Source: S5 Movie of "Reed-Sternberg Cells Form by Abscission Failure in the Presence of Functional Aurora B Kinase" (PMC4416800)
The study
The authors use cell lines derived from classical Hodgkin lymphoma, which contain small mononucleated cells alongside large mononucleated or multinucleated cells (Hodgkin and Reed-Sternberg cells). They ask where the large cells come from, using size-separated cell fractions, live imaging of unlabelled cells and immunofluorescence of mitotic cells.

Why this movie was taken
It is the higher time resolution recording of one small mononucleated cell going through mitosis and the period after it. The movie caption gives the line as HDLM2; the legend of the related figure says KMH2, so the line is not fully certain. No drug treatment is described. Single panel, differential interference contrast (DIC), 63x/1.40 oil objective, greyscale, no fluorescent marker; light and dark edges are optical relief, not a label. One image every 30 s; the printed clock (hours:minutes:seconds) runs from -00:03:30 to 02:02:30, with zero set at anaphase. No scale bar is visible in the frames supplied. Part of another cell is at the lower left.

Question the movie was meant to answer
How does this small cell proceed through division, and what is its state by the end of the recording?

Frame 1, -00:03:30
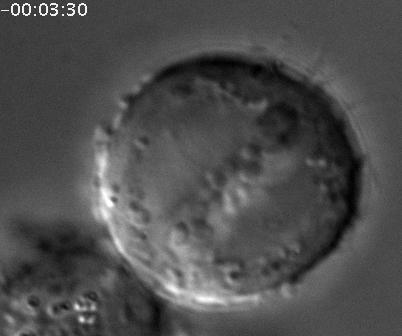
This Hodgkin-line cell is in metaphase, its chromosomes gathered in a plate and the spindle about to pull the sister chromatids apart. In unlabelled DIC, the knobbly band across the middle of the cell is best read as condensed chromosomes seen edge-on, and no nuclear outline surrounds it. The smooth zones flanking the band probably hold the two half-spindles, whose microtubules exclude larger organelles; granules and vesicles lie mostly near the cortex. The cell is nearly spherical, as expected when a stiff actomyosin cortex and osmotic pressure round cells up in mitosis, and short, fine projections stud its surface. A round body near one end of the plate could be a vesicle or vacuole; DIC cannot identify it.

In other animal cells, once kinetochores are attached the checkpoint releases APC/C, which triggers cohesin cleavage and cyclin B loss. Chromatids separate, a RhoA-driven actomyosin ring furrows between them, and abscission later cuts the midbody bridge. The movie tests whether this mononucleated cell completes that sequence. Large or multinucleated cells could arise by failed cytokinesis, re-fusion of daughters, mitosis without division, or fusion of unrelated cells. Contact with the neighbouring cell, which abuts it here, is not itself evidence of fusion.

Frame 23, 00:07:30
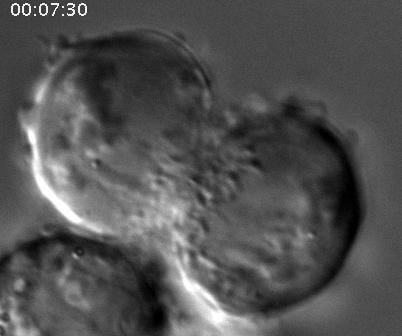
The cell has separated its chromosomes and is well into cytokinesis. The metaphase plate, still visible 1.5 min before anaphase, gives way to material on both sides of a smooth interzone. By 2 min the cell lengthens perpendicular to the former plate, as expected if anaphase spindle elongation and polar cortical relaxation act together.

By 3 min a furrow cuts in between the separating masses, first and deepest on the side away from the neighbour, then from both sides, leaving two similar-sized lobes by 6 min. This placement fits a RhoA-activated actomyosin ring positioned by the central spindle. The early one-sidedness may reflect an off-centre ring or the neighbour's contact. Blebs at the outer ends around 5.5 min probably vent pressure from the contracting cortex. Fine ridges and granules at the equator could be puckered cortex or organelles crowded into the neck.

An edge already runs between the lobes from 6 min, but at 7.5 min, at a different focus, equatorial material seems to cross it. The lobes overlap, so the neck's true width is hidden. Furrowing has begun normally, but abscission remains untested.

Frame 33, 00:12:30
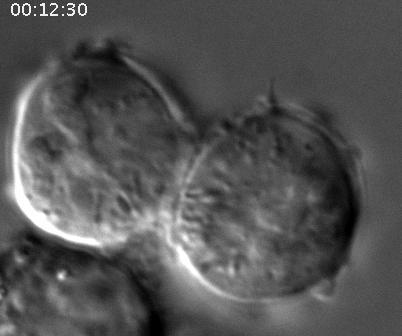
The daughters are now late in cytokinesis: the furrow has closed far enough to put a boundary between them, and each lobe is rounding up as its own cell. The border between the lobes is visible again by 8–8.5 min and is clearest at 12.5 min, when the daughter farther from the neighbour has an almost complete circular outline. The actomyosin ring has probably constricted to a narrow intercellular bridge, but the overlapping lobes hide it, so the border does not show that abscission has occurred.

The equatorial ridges now lie beside the border, pointing along the former spindle axis. They fit cortical folds gathered by the ring, or organelles aligned on midzone microtubules. Formerly smooth cytoplasm becomes more granular, probably as spindle microtubules disassemble and organelles spread back. Polar blebs keep appearing and retracting to 11.5 min, so the cortex remains contractile. No re-formed nuclear outline can be identified confidently, and the furrow shows no regression.

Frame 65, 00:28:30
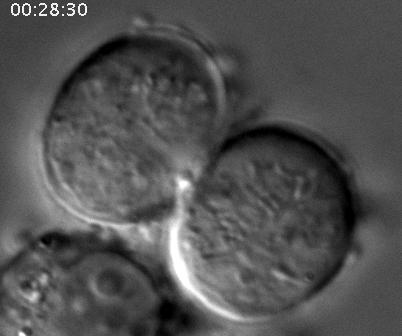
The daughters have moved from active furrowing into a calmer, late-cytokinetic state: each is now an almost complete sphere, and they meet only at a narrow neck. The cortex stays mobile first, with a bleb at 15 min, a short-lived pointed corner on the far daughter at 18 min, and elongation of the daughter beside the neighbour at 20.5–23 min, before both round up by 28.5 min. Local actomyosin contraction probably drives these shape changes, which may also help swing the pair about their contact.

A compact body stays at the neck from 25 to 28.5 min and could be the midbody, but overlapping membranes could look similar. In HeLa cells the bridge's membrane is cut on average about three hours after furrowing (PMC10908825), so the daughters are probably still tethered.

The neighbour shows a nucleus and nucleolus, whereas neither daughter has a clear nuclear outline, perhaps because focus lies near their surface. Ridges now spread across the far daughter, so my midzone-microtubule explanation weakens; surface folds or mitochondria fit better.

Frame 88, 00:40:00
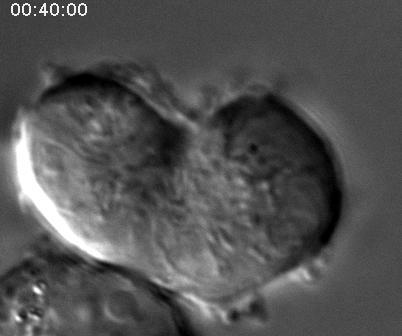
The two daughters are coming back together: they first flatten against each other, then the border between them disappears, and by 40 min the pair shares one heart-shaped outline with a cleft only on the side away from the neighbour. Until about 34.5 min they are distinct lobes with a pinched waist, though both lose their spherical shape. From 34 to 37.5 min their contact lengthens by roughly half, mostly toward the neighbour, with a sharp border still along it. At 38 min the border is lost at the neighbour's end; by 40 min only a shadow near the cleft remains, and granular, ridged cytoplasm runs across its former position.

This fits furrow regression through a bridge that was never cut, probably because the cortex was not stably anchored at the midbody while contractility pulled the membrane open. A border that persists and then vanishes from one end would also fit re-fusion of membranes pressed together, or intact membranes tilted out of focus; DIC cannot prove cytoplasmic continuity. The calm state at 28.5 min was therefore only transient. The neighbour keeps its own border, so fusion with it is not supported.

Scalloped contours along the far daughter's outer edge from about 38 min may be its first re-forming nuclear envelope, and a smooth patch beside the vanishing border could be a nuclear lobe or a vacuole.

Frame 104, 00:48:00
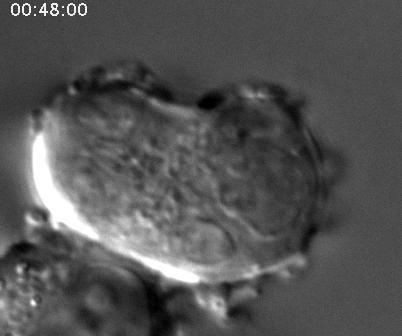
The pair is continuing to merge into one cell body: the remaining cleft opens from a sharp notch at 40 min to a shallow saddle by 46.5 min, and the outline becomes a compact bean. Granular cytoplasm fills the former waist and no complete border reappears across it, which strengthens the case for true reunion over daughters merely pressed together. Cortical tension probably drives this rounding now that no ring holds the waist. Small blebs and projections come and go around the margin, so the cortex is still active.

Smooth, curved contours become clearer inside. In the far lobe a rounded contour shows near the outer edge at 43–46 min, and a larger one encloses much of the lobe by 46.5–48 min. A smaller one lies near the neighbour's side, on the far daughter's side of the old border, and forms a nearly closed oval by 46.5–47.5 min. They are probably re-formed nuclear envelopes, with organelles displaced between them, which would make the cell binucleate or multinucleate. The larger contour could instead be residual daughter membrane seen obliquely, and I cannot count nuclei in this one focal plane. The neighbour remains separately bounded.

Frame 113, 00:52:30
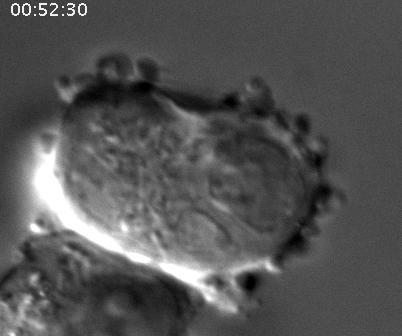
The re-merged cell stays as one body while its cortex blebs more vigorously and its nuclei probably continue to re-form. The larger contour in the far lobe sharpens from about 51 min into a nearly closed oval, and by 52.5 min a rim of cytoplasm separates it from the cell surface. This favours a nuclear envelope and weakens my alternative of residual daughter membrane. The smaller compartment is again a nearly closed oval at 49 min and then shows mainly its inner arc, so it could be a second nucleus or another lobe, and a binucleate state is still unproven.

Small round blebs change from frame to frame and stud much of the free margin by 52.5 min, though a focus shift may exaggerate this. Contractility probably keeps detaching membrane from a weakly attached cortex. Early apoptosis also causes blebbing, but I see no shrinkage or nuclear fragmentation.

Only a shallow saddle marks the old furrow, now spanned by a thin edge that may be membrane drawn taut between the lobes. No dividing border returns.

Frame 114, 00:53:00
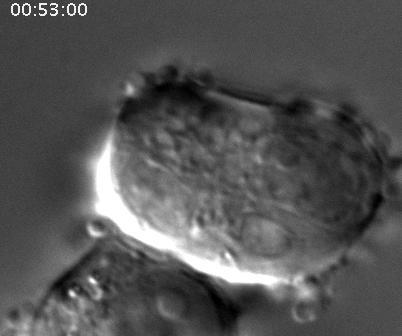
The cell remains a single re-merged body, and I see no new step in its cell-cycle exit over these 30 s. It and its neighbour jump sideways together, so this is a field shift, not migration. Focus changes too, so the sparser blebs and straighter margin over the old furrow cannot be read as cortical quieting or further regression.

The new plane does help with the interior. The smaller contour near the neighbour's side, lately an open arc, is again an almost closed, smooth oval, as it was at 47–49 min, so it is probably a separate compartment. It is much smaller than the far-lobe contour, which is fainter here, and could be a small nucleus, a nuclear lobe cut near its edge, or a vacuole. In the lobe beside the neighbour, a smoother area bordered by a faint line might be another nucleus, but its outline is incomplete. Multinucleation therefore remains plausible but unproven. The neighbour still has its own border.

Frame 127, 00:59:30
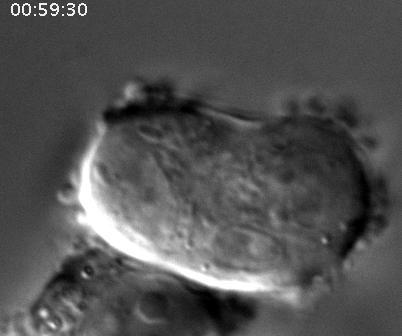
The merged cell now looks more convincingly like a cell with at least two re-formed nuclei. In the lobe beside the neighbour, the smooth area gains a firm inner boundary from about 55.5 min, and by 58.5 min a long curved edge separates it from the granular cytoplasm packed into the middle of the cell. That fits a nuclear envelope expanding as chromatin decondenses and pushing organelles aside. A faint darker patch inside at 59.5 min could be a nucleolus reassembling, as expected in early G1.

The far-lobe contour fades in and out with focus, but contained a round, nucleolus-like body at 54 min. The small oval persists throughout and looks longer at 59.5 min, with a compact body inside; this makes a simple vacuole less likely and a small nucleus or nuclear lobe more likely.

Blebs still turn over within a minute or so, including a large one on the far lobe at 57.5 min. The old furrow's saddle deepens slightly, but no dividing border returns, so renewed cleavage is not supported.

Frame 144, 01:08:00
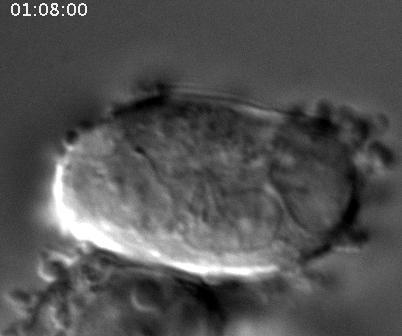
The cell completes its furrow regression in outline: the last saddle flattens by about 62.5–63.5 min, and by 68 min one smooth ellipse encloses both former daughters. Cortical tension probably pulled the margin straight there, with the thin edge over the old cleft perhaps a membrane fold being taken up. The slight deepening I noted at 59.5 min was therefore transient.

Inside, the case for two nuclei at opposite ends strengthens. The long curved edge in the lobe beside the neighbour persists through focus changes, and a comparable edge in the far lobe, faint from about 62.5 min, is sharp by 68 min, with granular cytoplasm between them. These are probably the inward-facing sides of two nuclear envelopes. The far edge could still be a membrane fold, since neither contour closes fully. The small oval cannot be followed reliably, so a third nucleus remains uncertain.

Blebs still turn over at both ends, and the neighbour remains separately bounded.

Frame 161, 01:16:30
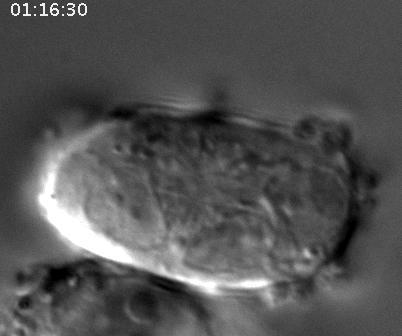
The merged cell now organises its interior as one binucleate cell would, with a nucleus probably at each end and a shared cytoplasmic centre. In the lobe beside the neighbour, the outer side of the contour appears from about 71 min and joins the inner edge into a nearly closed oval by 72.5–76.5 min, with darker, nucleolus-like patches inside, so a membrane fold is unlikely there. The far-lobe contour comes close to a closed oval at 69–70 min, which weakens my membrane-fold alternative for it, then is less complete to 76.5 min.

Between them, fine streaks radiate from a central area, most clearly at 72.5 min. They are probably mitochondria or other organelles aligned on microtubules from centrosomes gathered between the nuclei, though DIC shows neither directly. A single radiating pattern across the old border also supports one shared cytoplasm. A smooth rounded area nearer the neighbour's side keeps a third nucleus or lobe possible.

The saddle dips again around 71 min and flattens by 76.5 min, so the margin is still flexing, without renewed cleavage. Blebbing continues.

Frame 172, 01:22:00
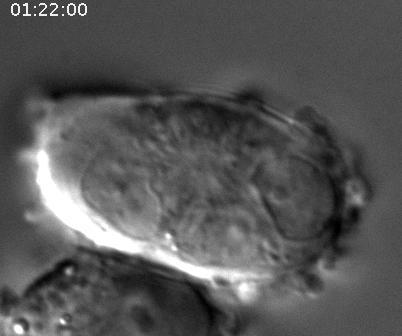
The cell is now very probably binucleate: two re-formed nuclei sit at opposite ends of one cytoplasm, with no membrane visible between them. The far-lobe contour, incomplete at 76.5 min, closes into a nearly continuous oval by 77.5 min and is sharp again at 80 and 82 min. It encloses round, nucleolus-like patches and keeps a cytoplasmic rim outside it, which makes my membrane-fold alternative unlikely.

The nucleus beside the neighbour keeps two darker patches through most of the interval, probably nucleoli reassembling as rRNA transcription resumes in G1. At 79–79.5 min another rounded area with its own dark patch shows beside it, farther from the neighbour, so this nucleus may have a lobe that crosses focus. Its inward edge becomes wavy from about 79.5 min, so the envelope may be pliable and pressed by cytoskeleton or organelles.

Streaks still fan out between the nuclei, supporting a shared microtubule array. Nearer the neighbour, the smooth rounded area persists with a compact body inside, so a third nucleus or a lobe remains possible.

The near end squares off, rounds and squares again as blebbing continues, but no furrow returns.

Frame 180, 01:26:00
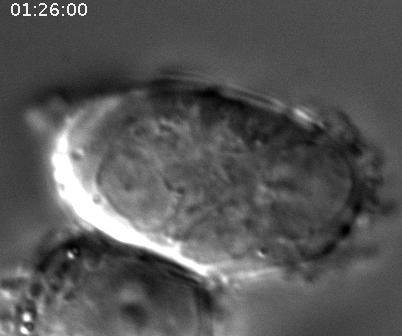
The cell holds its binucleate early-interphase state, with no new step in division. The nucleus beside the neighbour stays a smooth oval with one or two nucleolus-like patches. Its inward edge keeps changing shape, bulging at 83.5 min and notched from 84 min, where a small dark granule sits against it from about 82.5 min to 86 min. An organelle or cytoskeletal bundle probably presses a pliable envelope there, though a lobe passing through focus could look similar.

The far nucleus has a very sharp inward edge at 83 min, loses it after 83.5 min, partly regains it at 85.5 min and shows mainly its outer arc at 86 min. Because it returns, this is better read as tilt or focus than envelope breakdown. Curved edges near the neighbour's side remain too incomplete to establish a third nucleus.

Blebs and fine projections keep turning over, densest at the far pole, while the near end rounds again. That asymmetry may reflect stronger contractility or weaker cortical attachment there. No furrow or dividing membrane returns.

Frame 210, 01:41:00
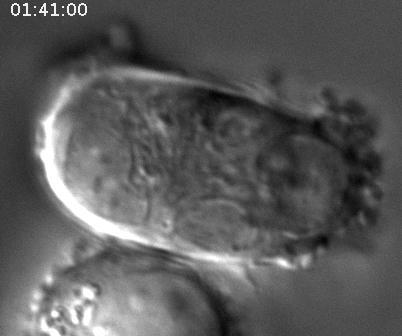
The merged cell now looks multinucleate rather than simply binucleate, because the third, smaller compartment beside the neighbour's side comes back sharply into view. Its curved edge returns at 87.5–88.5 min, is nearly closed by about 90 min and is still traceable at 101 min. A granular interior, and a position close to that of the small oval seen from 47 to 59.5 min, favour a small nucleus over a vacuole, so "binucleate" was probably too narrow. It may have formed around chromosomes left out of the main masses, but a lobe joined to another nucleus outside this plane would look the same.

The two end nuclei persist, and the far one holds a darker, nucleolus-like body from about 90 min. The outline of the nucleus beside the neighbour takes in a second rounded region away from the neighbour at 88.5 min and becomes one longer oval by 89–93 min. This may be a lobe coming into focus or a nucleus spreading; the cytoplasmic rim at its pole is thin afterwards. Streaks still radiate between the nuclei at 96 min. A small ring on the side away from the neighbour at 101 min is unidentified.

Blebs become concentrated at the far pole as the near end smooths. No furrow returns.

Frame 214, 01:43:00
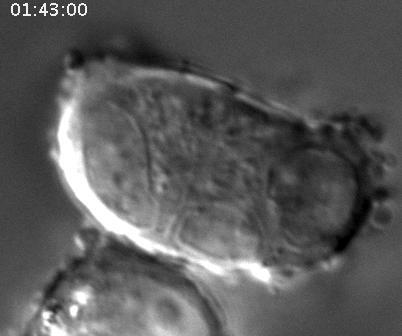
The cell stays multinucleate in early interphase, with its nuclei still being pliably reshaped and no sign of renewed division. In the nucleus beside the neighbour, the inward edge starts with a step and a bulge toward the neighbour's side, then smooths into an almost even curve by 103 min, while its darker, nucleolus-like patches persist. Relief of local pressure from organelles or cytoskeleton probably explains this, though a shift in focus through a lobed envelope could look similar.

The far nucleus shows a more complete rounded outline by 103 min. The third compartment remains traceable between the end nuclei, supporting a small nucleus without excluding a connected lobe. The unidentified ring seen at 101 min fades, so it is not good evidence for another nucleus.

The cortex is still contractile: the cell shortens slightly, its near end becomes squarer with a small corner projection, and the far pole's dense bleb cluster thins to scattered blebs, one a distinct sphere. The neighbour remains separately bounded.

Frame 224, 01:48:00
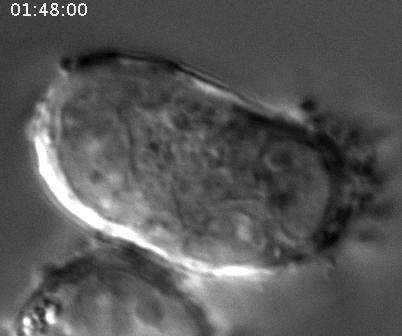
The cell remains multinucleate in early interphase, reshaping its nuclei and cortex without starting another division. In the nucleus beside the neighbour, the rounded pocket at the neighbour-side end returns at 104–105 min, then is lost, and the inward edge runs straighter by 107–108 min. A pliable envelope yielding to organelles or cytoskeleton would explain this, although its coming and going fits a small lobe crossing focus equally well.

The third compartment sharpens into an oval at 106.5 min, with a distinct compact body inside and a band of cytoplasm separating it from the far nucleus. That supports a separate small nucleus, but its contour loosens again by 108 min, so a connection outside this plane remains possible. The far nucleus keeps its outline and contains a round, probably nucleolar, body.

Far-pole blebs gather again from 105.5 min, so their earlier thinning was transient. Pointed projections on the neighbour-facing margin last several minutes and are gone by 108 min, consistent with local actin-driven protrusion or retraction. No furrow returns, and the neighbour stays separate.

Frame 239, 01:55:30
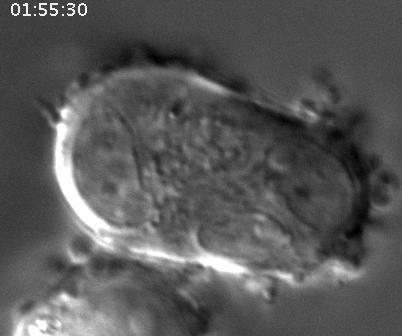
The cell remains multinucleate in early interphase, and its third compartment now looks more like a nucleus in its own right. From 109.5 to 113 min that compartment holds a smooth, dome-shaped outline against the neighbour-facing cortex, with granular contents and cytoplasm between it and both end nuclei. Its far side loosens again by 115.5 min, so a connecting lobe outside this plane is still possible.

The nucleus beside the neighbour keeps its nucleolus-like patch. By 114.5–115.5 min its neighbour-side end becomes rounded and almost closed, with a small bulge that may be a lobe. Streaks again fan through the cytoplasm between the nuclei at 113 min, fitting organelles aligned on a shared microtubule array.

The cortex loosens more widely: the near end's corner rounds off by 114.5 min, and small blebs and projections now also stud that end, so blebbing is no longer mainly at the far pole, though focus may exaggerate this. The far neighbour-side corner becomes angular by 115.5 min, probably through local contraction or protrusion. No furrow returns.

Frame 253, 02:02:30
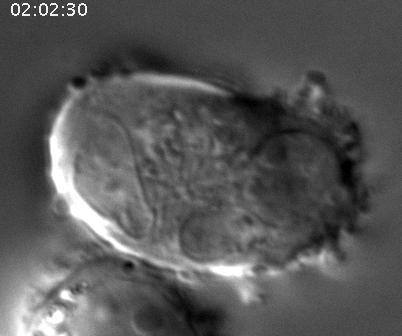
The cell ends the recording as one large, apparently multinucleate cell in early interphase. Its nuclei are still pliable: the inward edge of the nucleus beside the neighbour is wavy at 118 min, S-shaped at 120 min, then smooth by 121.5 min, and the envelope tapers to a clear rounded tip by 122.5 min. The far nucleus changes from an oblique oval to a broader, rounder outline, through turning, swelling or focus. The third compartment closes into an oval at 120 min, but its far side loosens again, so a separate nucleus is likely while a hidden connection remains possible.

The near end smooths while blebs stay crowded at the far pole, so the wider blebbing I noted at 115.5 min was transient.

Overall, division began normally and the daughters then reunited without visible fusion with the neighbour. An uncut bridge is the simplest explanation, but DIC cannot exclude abscission followed by re-fusion, count nuclei reliably or show whether this cell will divide again. In another movie of this study, sisters that seemed to fuse for hours rounded up separately at their next mitosis. There a border between the sisters kept showing, whereas here none does, so true reunion is likely, but only the next division would settle it.

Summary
A dividing cell must separate its chromosomes, pinch its cytoplasm with an actomyosin ring, and then cut the remaining bridge. This Hodgkin-line cell starts in apparent metaphase at -3.5 min, separates its chromosomes, and furrows from about 3 min. A border lies between similar-sized daughters from 6 min and is clearest at 12.5 min. By 28.5 min they are nearly spherical and meet at a narrow neck, perhaps still joined by a midbody.

The daughters then reunite. They flatten together along a lengthening border from 34 to 37.5 min, and the border vanishes from the neighbour's side between 38 and 40 min. The opposite cleft shallows by 46.5 min, and one smooth outline encloses both by 68 min, probably because cortical tension rounds the merged body. Smooth contours, hinted at in the far daughter from about 38 min, sharpen at the two ends between about 51 and 82 min, with nucleolus-like patches inside, as expected of nuclei re-forming in early G1. A third, smaller compartment is a nearly closed oval by 47 min and comes back into view from about 88 min. The cell stays undivided to 122.5 min, blebbing and reshaping its nuclei, while the neighbour keeps its own border.

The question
The movie answers this partly. It clearly shows that this small cell begins an ordinary division, forms two distinct lobes, and ends as one larger body with no visible border inside. The key frames are metaphase at -3.5 min, the narrow neck at 28.5 min, the shared outline at 40 min and the single ellipse at 68 min. Frames at 82, 101 and 122.5 min support at least two nuclei, probably three nuclei or lobes.

The movie does not settle the mechanism. Regression through an uncut bridge is likely, partly because 38 min is early: in HeLa cells the bridge is cut about three hours after furrowing (PMC10908825). Abscission followed by re-fusion would look similar; earlier work on Hodgkin lines reports incomplete cytokinesis with re-fusion of tethered sisters (PMC5432067). Apparent fusion can mislead: in another movie of this study, sisters in one outline rounded up separately at the next mitosis. Their border kept showing, whereas here it does not, and streaks radiate across its old position. Still, one focal plane cannot count nuclei or prove continuity, and one cell cannot show how common this route is.

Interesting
1. A third compartment appears after what looked like a two-way chromosome separation. It is seen first on the far daughter's side of the old border, as the daughters reunite. It could be a nucleus built around lagging chromosomes, or a lobe of an end nucleus. I am moderately confident it is nuclear, and unsure it is separate. Labelled histone and lamin imaged in 3D, with centromere staining, would test this.

2. The daughters reunite after a calm interval, and the border is lost first on the side touching the neighbour. The timing is clear, but any role for contact is a guess. In this study's movie of failed abscission, sisters stayed apart for over five hours before rejoining within about 10 min, so the delay varies widely. The bridge may have been weakly anchored at its midbody. Imaging anillin, septin and ESCRT-III in isolated and touching cells, with photoactivated cytoplasmic dye passed between daughters, would test anchorage, contact and continuity.

3. Blebbing outlasts cytokinesis by nearly two hours and gathers mainly at the far pole late on. This may reflect locally high contractility or weak membrane–cortex attachment. The persistence is clear; the cause is not. Myosin and ezrin reporters, ROCK inhibition and a caspase sensor would separate contractility, attachment and early apoptosis.

